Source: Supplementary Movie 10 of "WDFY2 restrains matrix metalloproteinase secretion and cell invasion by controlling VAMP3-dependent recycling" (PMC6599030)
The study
The authors ask how the membrane-bound matrix metalloproteinase MT1-MMP, an enzyme that degrades extracellular matrix, is sorted and recycled after endocytosis, and what the endosomal protein WDFY2 does in this. Most of the live imaging uses hTERT-RPE1 human cells.

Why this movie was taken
It is part of the description of the endosomal compartments that MT1-MMP passes through. It is a single panel showing a small region of a living cell, probably hTERT-RPE1 (the cell line and genotype are not stated for this movie; no treatment is mentioned). Green is GFP-MT1-MMP, the cargo. Red is mCherry-RAB4, a small GTPase used as a marker of fast recycling. WDFY2 is not labelled here. Deconvolved widefield time-lapse of endosomes and endosomal tubules. The printed clock runs from 0 to 58 s over 30 frames, so about 2 s per frame in this file, although the caption says images were acquired every second. Scale bar 1 µm.

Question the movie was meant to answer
Where are MT1-MMP and RAB4 on endosomes and endosomal tubules relative to each other, and does this change over about one minute?

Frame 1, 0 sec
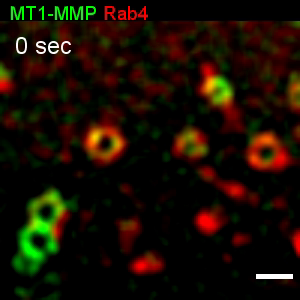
These endosomes are sorting stations for MT1-MMP, a transmembrane protease that cleaves extracellular matrix at the cell surface. After endocytosis, MT1-MMP sits in the endosome's limiting membrane, and from there it can be sorted into tubules that return it to the surface or kept in the vacuole for slower recycling or degradation. RAB4, when GTP-bound, recruits effectors to early endosomal membrane and is known from other work to mark domains and tubules of fast recycling. The movie asks whether MT1-MMP enters those RAB4 domains and tubules.

At the start, the endosomes already differ in composition. Several vacuoles about 1 µm across carry both proteins around a dark lumen, and one of these is dominated by RAB4. Two touching vacuoles are both rich in MT1-MMP but differ in RAB4: the upper one carries it around its rim and as a patch reaching down beside the contact, while most of the lower one's rim has almost none. The lower vacuole is therefore probably the more mature, though a single frame cannot show that it lost RAB4. A smaller MT1-MMP body already adjoins it below. On the uppermost vacuole of the field the two proteins are partly segregated, with MT1-MMP on one face and RAB4 on the other and in short extensions. An elongated, beaded RAB4 structure nearby, probably a tubule, contains little detectable MT1-MMP, so RAB4 membrane is not uniformly loaded with this cargo.

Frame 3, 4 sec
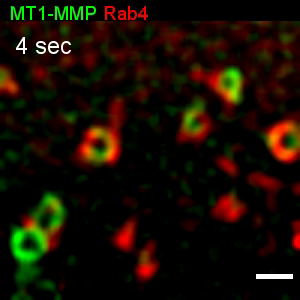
The endosomes are remodelling RAB4 membrane into tubules within seconds while most detectable MT1-MMP stays on the vacuoles. The beaded RAB4 structure noted earlier now looks like a tubule of the small mixed vacuole: at 2 s it runs from that vacuole as a nearly continuous process over 2 µm long. By 4 s it has become two separate rods, and the vacuole has moved about 0.7 µm away from them, still carrying MT1-MMP. This fits scission, probably helped by motor pulling or actin at the neck, although a thin bridge or part of the tubule may have left focus. Neither rod has clear MT1-MMP, so any carriers released here would hold little of this cargo.

The large mixed vacuole to its left now has a RAB4 extension about 1 µm long, also poor in MT1-MMP; such rapid appearance suggests pulling along a microtubule. On the uppermost vacuole, RAB4 still faces away from the MT1-MMP-rich side, and its extensions come and go. In the MT1-MMP-rich pair, the upper vacuole's RAB4 ring opens at 2 s, and by 4 s RAB4 is strongest as two patches flanking the contact; RAB4 may be clustering there, or the vacuole may have tilted.

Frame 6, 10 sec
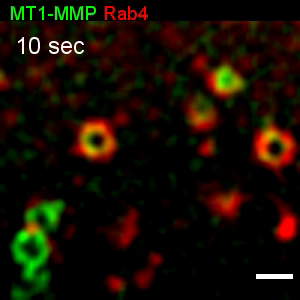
MT1-MMP occupies membrane extensions of its own, with little RAB4. Below the lower vacuole of the MT1-MMP-rich pair, the adjoining MT1-MMP body, faint until now, spreads and brightens into a process of about 1 µm clearly joined to the vacuole by 8 s, then looks irregular by 10 s. The upper vacuole also draws out a short MT1-MMP-rich point. These endosomes are probably tubulating cargo through a RAB4-poor route, though a neighbouring compartment rising into focus could look similar. RAB4 is now clearest where the two vacuoles touch.

RAB4 tubules are breaking up or retracting. At 6 s the two rods form an almost continuous, bent chain toward a bright RAB4 body, so my reading of them as separate at 4 s was too firm. By 8 s one is a compact punctum and the other is largely gone. The left mixed vacuole loses its RAB4 extension, leaving a faint punctum nearby, consistent with scission or partial retraction. Both large mixed vacuoles keep both proteins.

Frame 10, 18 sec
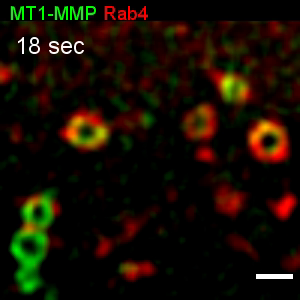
The MT1-MMP-rich route stays largely separate from RAB4 membrane. The process below the lower vacuole persists and remains attached, but it looks hook- or loop-like at 12–14 s and then like a narrow beaded column by 18 s, so a looping tubule and a small adjoining vacuole both fit. RAB4 still marks the contact between the paired vacuoles, and by 18 s it is again visible around much of the upper one's rim, while the lower rim stays almost free of it.

The right mixed vacuole keeps forming short RAB4-rich buds that shift around its rim and flatten by 18 s, without a clear release. MT1-MMP stays on the vacuole body, suggesting that RAB4 domains form repeatedly but not every bud becomes a carrier. The left mixed vacuole again points RAB4 toward its nearby punctum at 14 s. The uppermost vacuole has only weak RAB4 at 16 s, then shows a tapered RAB4 extension by 18 s, probably a newly pulled tubule.

Below the small mixed vacuole, a RAB4 punctum touches it at 16 s and is separate again at 18 s, so contact does not establish fusion. One small bilobed RAB4 structure carries MT1-MMP at one end at 14 and 18 s, though little is detected at 16 s, so the separation is not absolute.

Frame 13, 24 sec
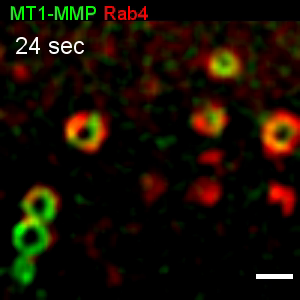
The mixed endosomes are now sorting the two proteins into patches within one limiting membrane. The left mixed vacuole pushes out an MT1-MMP-rich bulge at 20 s; by 24 s it is rounder, with MT1-MMP concentrated along one sector and RAB4 strongest on the opposite side. The small mixed vacuole also becomes more polarised. Such domains could prepare separate exit routes, although rotation of the vacuole could contribute.

RAB4 membrane keeps tubulating. From the RAB4 patch beside the MT1-MMP-rich lower vacuole, a faint RAB4 process reaches outward almost 1 µm at 20 s; at 22 s it is a broken line of over 1 µm, and by 24 s only a stub remains, consistent with scission or retraction. No MT1-MMP is detected along it, although MT1-MMP is abundant on the adjoining membrane. The right vacuole extends a RAB4 process at 22 s that is only a short bud by 24 s. The small vacuole points toward the RAB4 body below at 20 s, then rounds up without merging. The uppermost vacuole moves about 0.7 µm, probably along a microtubule, and its tapered RAB4 extension shrinks or detaches.

The MT1-MMP process below the pair hooks at 20 s, then compacts into a teardrop still touching the vacuole, with faint RAB4 at the junction. This fits partial retraction or a small adjoining endosome, not clear release.

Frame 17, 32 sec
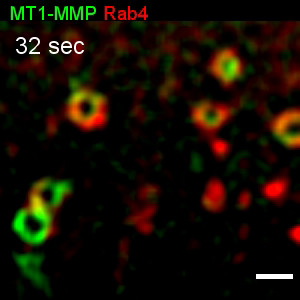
The mixed endosomes are tubulating both membranes, from separate sites. The left mixed vacuole, moving about 0.7 µm, already bears an MT1-MMP-rich projection at 26 s; at 28 s it extends RAB4 to one side while a small MT1-MMP-rich bud stands at its top. By 30 s the RAB4 process is a detached punctum, consistent with scission or retraction, whereas the MT1-MMP bud persists at 32 s. Rotation alone would not explain two distinct projections, which supports separate exit domains.

In the MT1-MMP-rich pair, the upper vacuole grows a RAB4-poor projection from 28 s that thickens and swings outward by 32 s. Below the lower vacuole, the MT1-MMP process spreads and lies across a narrow gap, either detached or held by a thin neck out of focus. RAB4 is strong at the contact between the two vacuoles, and a strip of it continues down one side of the lower vacuole, whose remaining rim carries little.

The right vacuole's bright RAB4 bud shifts around the rim, then is no longer visible by 30 s; its fate is unclear at the field edge. The RAB4 body below the small vacuole elongates, compacts, and is joined to it by a faint RAB4 neck at 32 s.

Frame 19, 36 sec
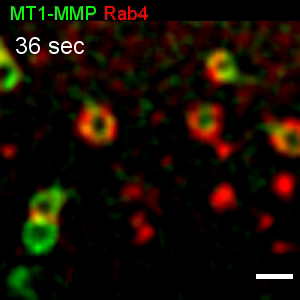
MT1-MMP is now drawn into short extensions on several mixed endosomes, on the uppermost vacuole from the side opposite RAB4. That vacuole forms an MT1-MMP-rich point at 34 s, which becomes a thin, faint process about 0.6–0.7 µm long by 36 s, while RAB4 concentrates across the rim. Its growth within a few seconds suggests pulling by a microtubule motor. The left mixed vacuole keeps its MT1-MMP bud as it moves about 0.6 µm, so this domain is more stable than its RAB4 extensions. The right vacuole also gains an MT1-MMP projection by 36 s, but RAB4 lies beside and at its base, so separation there is incomplete.

Another endosome enters the field on the left: RAB4-bright membrane reaches the edge at 34 s, and by 36 s it is followed by a vacuole rich in MT1-MMP that joins a mixed region. MT1-MMP-rich membrane next to RAB4-rich membrane is therefore not peculiar to the first pair.

Below that pair, faint strands reach the MT1-MMP process at 34 s, but by 36 s it is compact and across a gap. RAB4 remains at the pair's contact.

The RAB4 body under the small vacuole separates at 34 s and is rejoined by a neck at 36 s, suggesting repeated contact or a tether moving through focus.

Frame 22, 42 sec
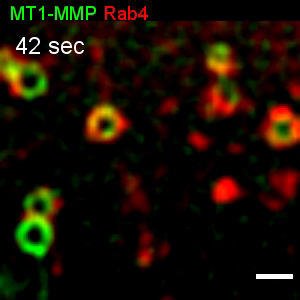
MT1-MMP domains are now being gathered into buds and then lost from vacuoles that keep RAB4. On the right mixed vacuole, the MT1-MMP projection condenses by 40 s into a compact bud with little RAB4, while RAB4 covers the rest of the rim; by 42 s the bud is gone and RAB4 forms a cap. This fits scission, but rotation or resorption is possible, since no free carrier is seen. The upper vacuole of the MT1-MMP-rich pair loses its projection by 40 s, when an MT1-MMP punctum lies nearly 1 µm away, a better candidate carrier. The lower vacuole bulges at 40 s, then points toward a thin, RAB4-poor process by 42 s, probably a new tubule. RAB4 meanwhile rings the upper vacuole and runs as a narrow strand down the side of the lower one, pointing at 42 s toward a RAB4 punctum beyond it.

The endosome that entered on the left is now a second joined arrangement: a vacuole about 1 µm across, MT1-MMP-rich on its free side, meets a RAB4-bright region at its junction with a mixed neighbour.

The left mixed vacuole's MT1-MMP bud flattens by 40–42 s, so that domain was less stable than I suggested. The small vacuole moves about 0.7 µm up to the uppermost one, leaving its RAB4 body behind, which appears as two puncta by 42 s; this favours a temporary tether.

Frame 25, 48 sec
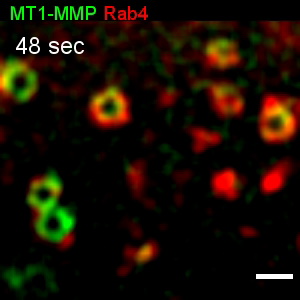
RAB4 membrane again draws out a tubule without detectable MT1-MMP. By 44 s a thin, bent process about 2 µm long runs from the stretched RAB4 body below the small vacuole through the site of a neighbouring punctum, then on toward a RAB4 body beneath the right vacuole. By 46 s only compact structures remain, consistent with scission or rapid retraction. Below the centre of the field, another small RAB4 structure has part of its area filled by MT1-MMP, strongly at 44 and 48 s, so some RAB4 carriers probably hold this cargo.

On the MT1-MMP-rich pair, the RAB4 strand from the contact now runs down the other side of the lower vacuole, ending in a free tip at 44 s and near a bright RAB4 spot at that vacuole's base by 48 s. The lower vacuole's MT1-MMP bulge shifts around the rim as the pair tilts, suggesting that both domains are carried round by rotation. The faint process below is now separate and ring-like, so a neighbouring MT1-MMP compartment is likelier than the new tubule I proposed.

On the right vacuole, an MT1-MMP patch sits across the centre, flanked by RAB4, at 44–46 s, then a mixed rim returns. Its vanished bud may therefore have rotated out of the focal plane, which weakens my scission reading.

The small and uppermost vacuoles separate without fusing.

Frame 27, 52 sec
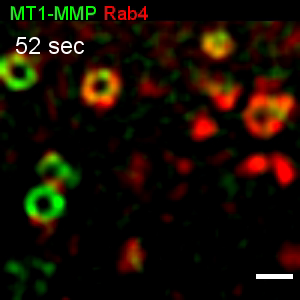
RAB4 at the base of the lower MT1-MMP-rich vacuole now sharpens into a tail, although the rest of that vacuole's rim carries almost none. The base spot becomes a tapered process at 50 s, then a thin tail by 52 s, with little MT1-MMP. It may be a RAB4 exit site on this vacuole, but it follows the strand that reached the base from the contact, so RAB4 membrane lying against the vacuole and supplied from the upper one fits as well. The upper vacuole meanwhile extends an MT1-MMP-rich, RAB4-poor lobe to one side, and RAB4 still marks the contact between the two.

On the right vacuole, RAB4 now covers most of the rim, while MT1-MMP is confined to one sector leading into a mixed lobe. The uppermost vacuole shows greater overlap; domain mixing or rotation could explain this.

Two RAB4 bodies beneath the right vacuole bend and close from about 1.3 to 0.8 µm apart, probably moved by motors, without visibly fusing. The ring-like MT1-MMP compartment breaks into puncta, through fragmentation or leaving focus.

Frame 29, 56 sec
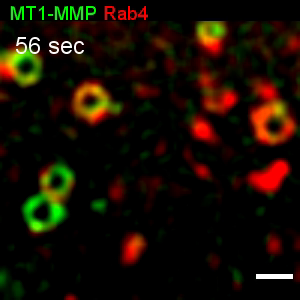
The left mixed endosome is now sorting MT1-MMP into a RAB4-poor extension. At 54 s a short projection appears on its rim, and by 56 s it is a small bud on a narrow neck, with RAB4 strongest on the adjacent rim. The vacuole moves about 0.5 µm meanwhile, so a motor may be pulling on the bud; its release is not seen.

The uppermost vacuole repolarises, with MT1-MMP above and a tapered RAB4 point below. Its lumen was indistinct at 52 s, so the overlap I noted was probably a view through its cap rather than domain mixing.

The two RAB4 bodies beneath the right vacuole come together by 54 s and form one bent structure at 56 s. This fits fusion, but overlap is possible.

In the MT1-MMP-rich pair, the RAB4 tail and MT1-MMP lobe are lost, consistent with retraction or release. An MT1-MMP punctum brightens about 1 µm away, possibly a carrier, but its origin is not visible.

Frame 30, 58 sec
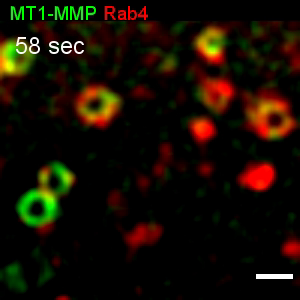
The endosomes are still reshaping both kinds of membrane as the movie ends, and formation of a bud does not commit it to release. The left mixed vacuole takes its necked MT1-MMP bud back into a broad, MT1-MMP-rich corner of the rim, with RAB4 strongest on the other sides. Resorption is likely, though rotation could hide the neck. The RAB4 pair beneath the right vacuole is now one compact body, which strengthens the case for fusion.

In the MT1-MMP-rich pair, the lower vacuole rounds up with a RAB4 punctum at its base, while RAB4 still marks the contact. The possible MT1-MMP carrier nearby is gone, so its fate is unknown.

Over the minute, MT1-MMP and RAB4 share vacuoles but repeatedly occupy different sectors and extensions. Mixed patches persist, notably on the right vacuole, so this is partial, shifting segregation. Most RAB4 tubules carry little detectable MT1-MMP, suggesting that much of it exits by another route, but delivery to the surface is not shown.

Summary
Endosomes receive internalised MT1-MMP and either return it to the surface through tubules and carriers or retain it; RAB4 marks membrane associated with fast recycling. Here, neighbouring vacuoles differed in composition from 0 s. Several carried both proteins; in a touching MT1-MMP-rich pair, the upper vacuole had RAB4 on its rim while most of the lower one's rim stayed almost free of it throughout. Within seconds, RAB4 membrane formed tubules with little detectable MT1-MMP: over 2 µm long at 2 s, over 1 µm beside the pair at 22 s, and about 2 µm at 44 s, each later seen as separate bodies or a stub. MT1-MMP occupied separate extensions, including those on the left mixed vacuole at 26–36 s and the uppermost vacuole at 34–36 s. Many projections shrank again: the left vacuole's necked MT1-MMP bud at 56 s was a broad corner by 58 s. A second joined MT1-MMP-rich and RAB4-bright arrangement entered from 34–36 s. Microtubule motors and actin probably drive this remodelling, but neither is labelled. Scission fits several losses, though retraction, rotation or focus change remain possible.

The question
The movie answers this partly. MT1-MMP and RAB4 share many vacuoles but often occupy different sectors, and most resolved tubules are dominated by one of them. Segregation is clearest at 2 and 44 s (RAB4 tubules) and 36 s (MT1-MMP process opposite RAB4). It is incomplete: the right vacuole keeps mixed regions, and small RAB4 structures carry MT1-MMP at 14–18 s and at about 40–56 s. Domains shift within seconds, but the overall pattern lasts the minute, with no lasting conversion of a vacuole. Rotation, a single focal plane, any delay between channels and a display that hides faint signal limit the reading. Surface delivery is not shown, so low MT1-MMP in RAB4 tubules here does not exclude RAB4-dependent recycling, which has been reported for MT1-MMP in other cells (cited in PMC10323252). A RAB4-poor exit is also plausible, since macrophages recycle MT1-MMP quickly by a RAB14-dependent route (PMC10494930).

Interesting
RAB4 concentrates where the paired vacuoles touch, in most frames at about twice the level elsewhere on the upper vacuole, but not at 0, 24 or 48 s; the vacuoles do not fuse. A RAB4 strand often continues from there along the RAB4-poor lower vacuole. The contact could be a tether or a shared exit site. I am confident of the enrichment, though summed signal from two membranes may contribute, and unsure of its function. RAB4A works with rabenosyn-5 and the motor KIF3 in sorting by melanocyte endosomes (PMC6151265), so labelling these, acute RAB4 inactivation and 3D super-resolution would be good tests.

Buds often shrink back, for example at 56–58 s, so scission may limit carrier output more than bud formation does. I am moderately sure of resorption. In other cells MT1-MMP needs an actin-binding motif for efficient recycling (PMC6028553). Fast volumetric imaging with actin or dynamin-2 markers, and acute inhibition of either, would separate resorption from rotation.

Compact RAB4-bright bodies carry little MT1-MMP, and two appear to merge at 54–58 s. They may be a post-sorting recycling compartment. I am fairly sure they merge, but not of their identity. Transferrin pulse-chase, RAB11 labelling and photoactivated RAB4 or a membrane cargo would test identity and membrane mixing.

